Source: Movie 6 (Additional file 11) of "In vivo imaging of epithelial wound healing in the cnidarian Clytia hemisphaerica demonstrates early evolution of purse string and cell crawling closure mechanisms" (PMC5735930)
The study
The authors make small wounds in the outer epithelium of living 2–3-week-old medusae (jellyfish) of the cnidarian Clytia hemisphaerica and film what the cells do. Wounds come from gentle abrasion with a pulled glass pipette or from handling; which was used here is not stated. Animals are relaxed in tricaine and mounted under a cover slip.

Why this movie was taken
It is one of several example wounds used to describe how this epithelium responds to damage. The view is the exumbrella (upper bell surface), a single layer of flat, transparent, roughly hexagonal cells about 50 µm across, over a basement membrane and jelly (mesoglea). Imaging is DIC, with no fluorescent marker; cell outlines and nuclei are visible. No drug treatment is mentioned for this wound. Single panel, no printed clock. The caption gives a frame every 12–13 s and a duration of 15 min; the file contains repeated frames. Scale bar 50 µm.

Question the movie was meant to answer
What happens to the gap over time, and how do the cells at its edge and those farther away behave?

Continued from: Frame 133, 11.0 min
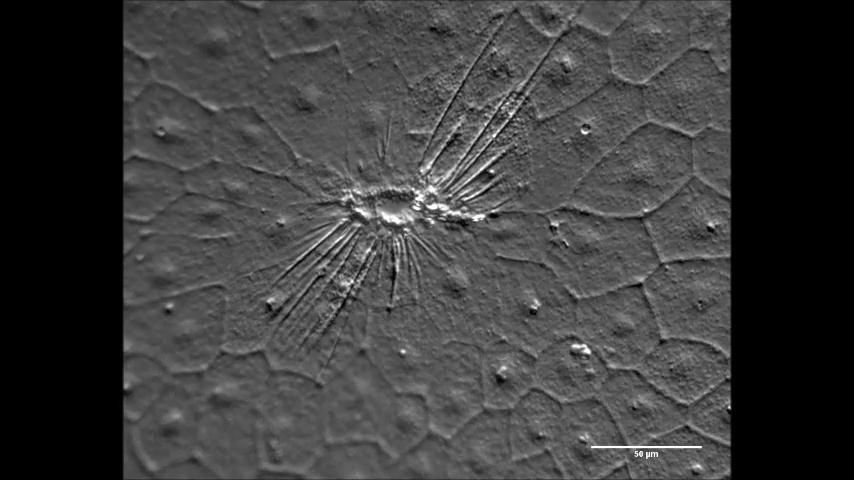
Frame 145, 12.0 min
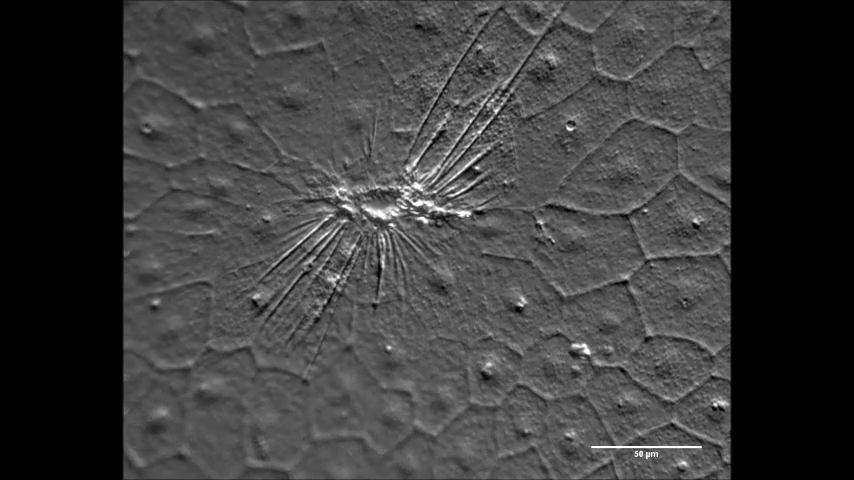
The marginal cells are still closing the gap, mainly across its width. Clearly bare matrix goes from about 15 by 8 to 13-14 by 6 µm. The raised rims of the long sides come 1.5 µm closer, much of the 2 µm lost in width. The dark upper rim and the scalloped lower one now leave only a slim strip of smooth matrix between them. Their crumpled edges are converging there, with or without lamellipodia, and have not met. The covered corner away from the cell remnants does not reopen.

The radial folds persist even with the opening nearly covered, so the marginal cells remain strained. Marginal cell bodies on opposite sides approach by about 1 µm, and so do cells about 70 µm out, which keep their neighbours.

A bright particle over one distant cell stays put while the cells slide beneath it by about 7 µm. It is probably stuck to the cover slip, which strengthens the view that the shared drift is the animal's movement. The convergence on the wound is separate, because it brings landmarks on opposite sides closer together, and a drift of the whole animal cannot do that.

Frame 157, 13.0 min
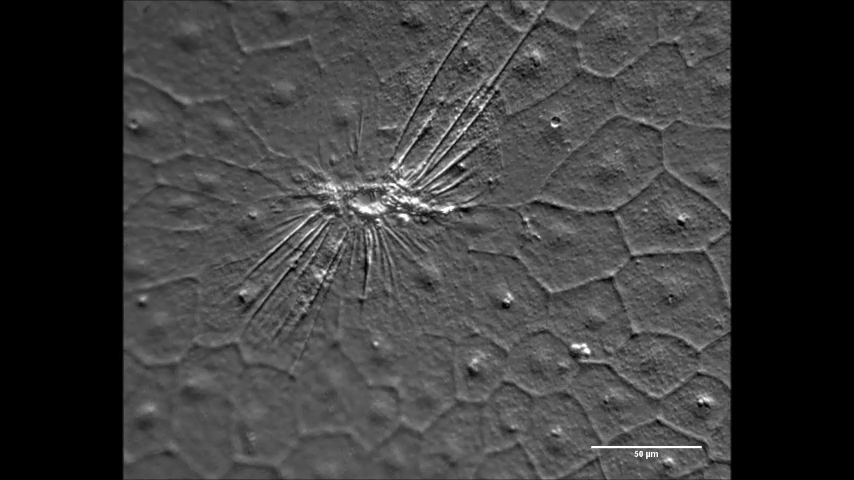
The marginal cells have nearly covered the wound. Clearly bare matrix shrinks from about 13 by 6 to 10-11 by 4-5 µm, near the measurement limit. Dark ribs on the upper rim now almost reach the lower rim beside the cell remnants, so the two edges are close to contact there. A small smooth patch remains, and neither membrane fusion nor new junctions can be seen. The corner covered earlier stays covered.

The upper rim has become a straighter, comb-like line of short ribs. Bunching of a rim shortened to about half its starting length could produce this, as could aligned lamellipodial ruffles. The raised rims of the long sides come only 0.8 µm closer, less than the gap narrows, so part of the last cover probably comes from the edges themselves spreading or being squeezed over the matrix.

The radial folds persist, and marginal cell bodies above and below the gap come about 1 µm closer. Cells about 70 µm out on either side have almost stopped converging, at about 0.2 µm, while drifting together by about 7 µm. The pull of the wider sheet is therefore fading as the gap shuts, or is now balanced by the stretched tissue.

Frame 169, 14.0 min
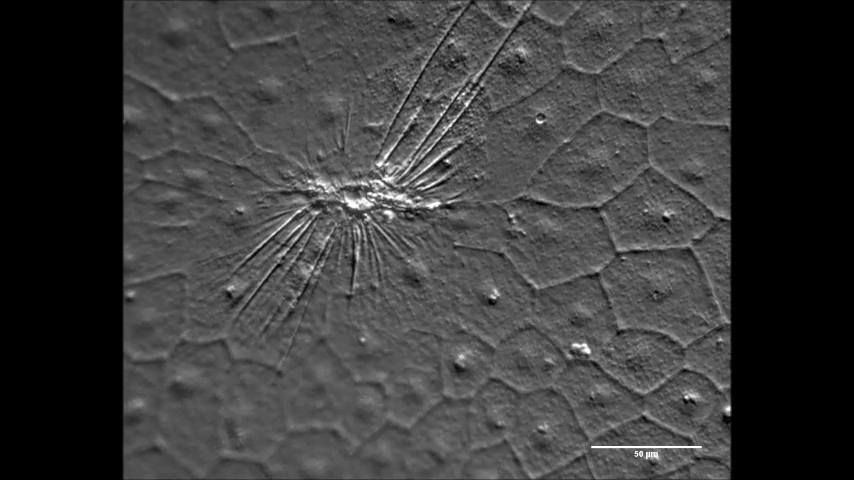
The marginal cells are bringing their two sides almost together. The remaining bare matrix shrinks from about 10 by 5 µm to a dimple perhaps 7-8 by 3 µm, and the ribbed upper rim now lies almost against the lower one, most closely beside the cell remnants. The edges probably touch or overlap there, but a small opening seems to remain, and DIC cannot show whether junctions have formed.

The raised rims above and below the gap come about 1 µm closer, continuing the slow approach noted at 13.0 min, and marginal cell bodies about 0.7 µm. The cells are therefore still drawn in slightly, while the edges spread or press over the last strip. Contraction along the rim or traction from adherent lamellipodia could do this, and the now slit-like opening cannot separate them.

The radial folds keep their reach, so near-closure has not relieved the strain. More distant cells keep their shapes and neighbours, drifting together by about 7 µm without measurable convergence, so the movement of the wider sheet has now effectively stopped.

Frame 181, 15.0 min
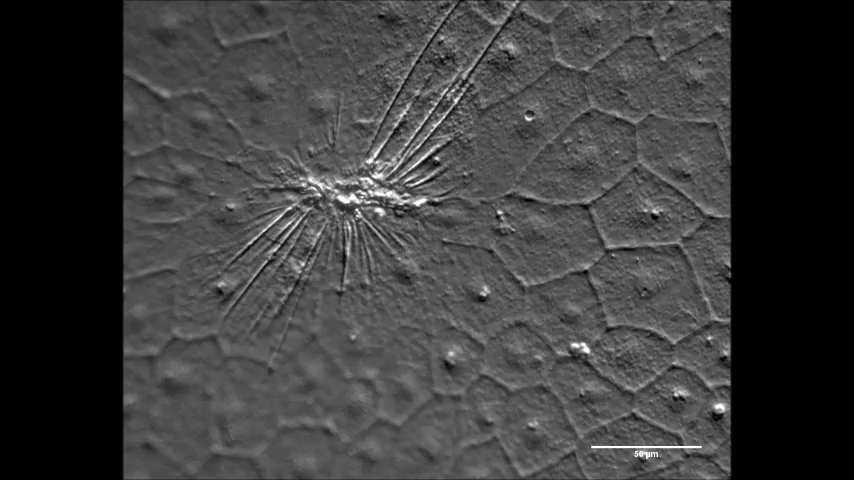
The marginal cells have closed the wound as far as DIC can show. The last dimple of bare matrix, about 7-8 by 3 µm at 14.0 min, disappears by about 14.5 min and does not reopen. Thick, ruffled margins now meet along a crumpled seam about 50-60 µm long, roughly on the wound's original long axis. Sealing and new junctions cannot be confirmed.

The raised rims above and below the seam come less than 1 µm closer in this last step, so the edges themselves, by thin protrusion or by crumpled rim pressed together, probably covered the final patch. The radial folds outlast closure, meaning an open edge is not needed to maintain them. Tension held across the seam, or slow relaxation of stretched cells, could explain that.

More distant cells drift about 2-3 µm together per half minute, keeping their neighbours and no longer converging. Over 15 minutes, the raised rims of the long sides came together by about 29 µm, cells about 20 µm behind the upper rim and just behind the lower one by 25 µm, and cells 70 µm out by 21 µm. Closure therefore came mainly from the whole surrounding sheet being drawn in, with the rim shortening by half. That pattern, with little sheet-like protrusion ahead of the rim, is best explained by purse-string contraction, probably helped by local protrusions.

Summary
The exumbrella is a single sheet of flat, joined cells over matrix, so its own cells must restore continuity. At 0.0 min they surrounded a bare gap of about 80 by 40 µm. It shrank to about 43 by 21 µm by 4.5 min and 33 by 16 µm by 7.5 min. The narrow ends then closed, the long sides came together, and no bare matrix was visible by about 14.5 min.

Most of this was the tissue moving in. The raised rims of the long sides came 29 µm closer, cells about 20 µm behind the upper rim and just behind the lower one 25 µm, and cells about 70 µm out on either side 21 µm. Over the first 4.5 min the fringe ahead of the central rims stayed 5-7 µm wide, so protrusion added little to the narrowing there. The tracked rim shortened by about half and crumpled, and the radial folds lengthened greatly. This pattern fits a contracting purse string that pulls marginal cells and, through them, their neighbours.

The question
The movie largely answers this. The gap closes, as the frames at 0.0, 4.5, 7.5, 11.0 and 15.0 min show. Edge cells are drawn forward as a thick, bunched rim and meet along a seam. Cells farther away keep their neighbours but are towed inward from the first minute. Inward movement alone does not prove contraction, because surrounding cells also converge in the study's blebbistatin movie, where lamellipodia form. The stronger evidence is that no broad, smooth sheet leads the rim, unlike in that movie and in a companion wound closed by lamellipodia. Only a strip 3-5 µm wide at the corner beside the remnants, seen from the start to about 3.5 min, and some ribs and a flap after 6.5 min look protrusive. The authors' caption to the companion movie describes this wound as closing by a purse string. DIC cannot show actin, myosin or new junctions. The file holds 31 different images, half a minute apart on this clock; at the caption's 12-13 s interval, closure would take about 6 min, so rates are uncertain.

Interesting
1. The longest upper folds grow from about 45 µm at 0.0 min to about 75 µm at 6.5 min and over 90 µm by 10.0 min, crossing into second-row cells. Pull may spread through cell junctions. I am confident of the growth, though focus affects exact lengths, and less sure of its cause. Laser cuts across folds or the rim, with and without myosin inhibition, would test this.

2. Inward movement of the sheet slows after about 5 min and nearly stops in distant cells by 13 min, while the last matrix is still being covered. Contraction may dominate early, and protrusion or pressed-together rim may finish the job. My confidence is moderate, because late movement is near the measurement limit. Live actin and myosin reporters, or Arp2/3 inhibition begun at different times, could separate the phases.

3. Broad lamellipodia are nearly absent, although other small wounds in this animal form them within minutes. In Clytia, lamellipodia retract where the basement membrane is damaged or blocked by a dead cell, and a contracting actin cable then closes the gap (PMC13329811). The membrane may be torn here, or the bright remnants may be in the way; this is a guess, because DIC does not show the membrane in this wound. Staining the basement membrane after closure, or removing the remnants, would test it. The folds and remnants also persist in the seam after closure, so the new contact may carry uneven tension.

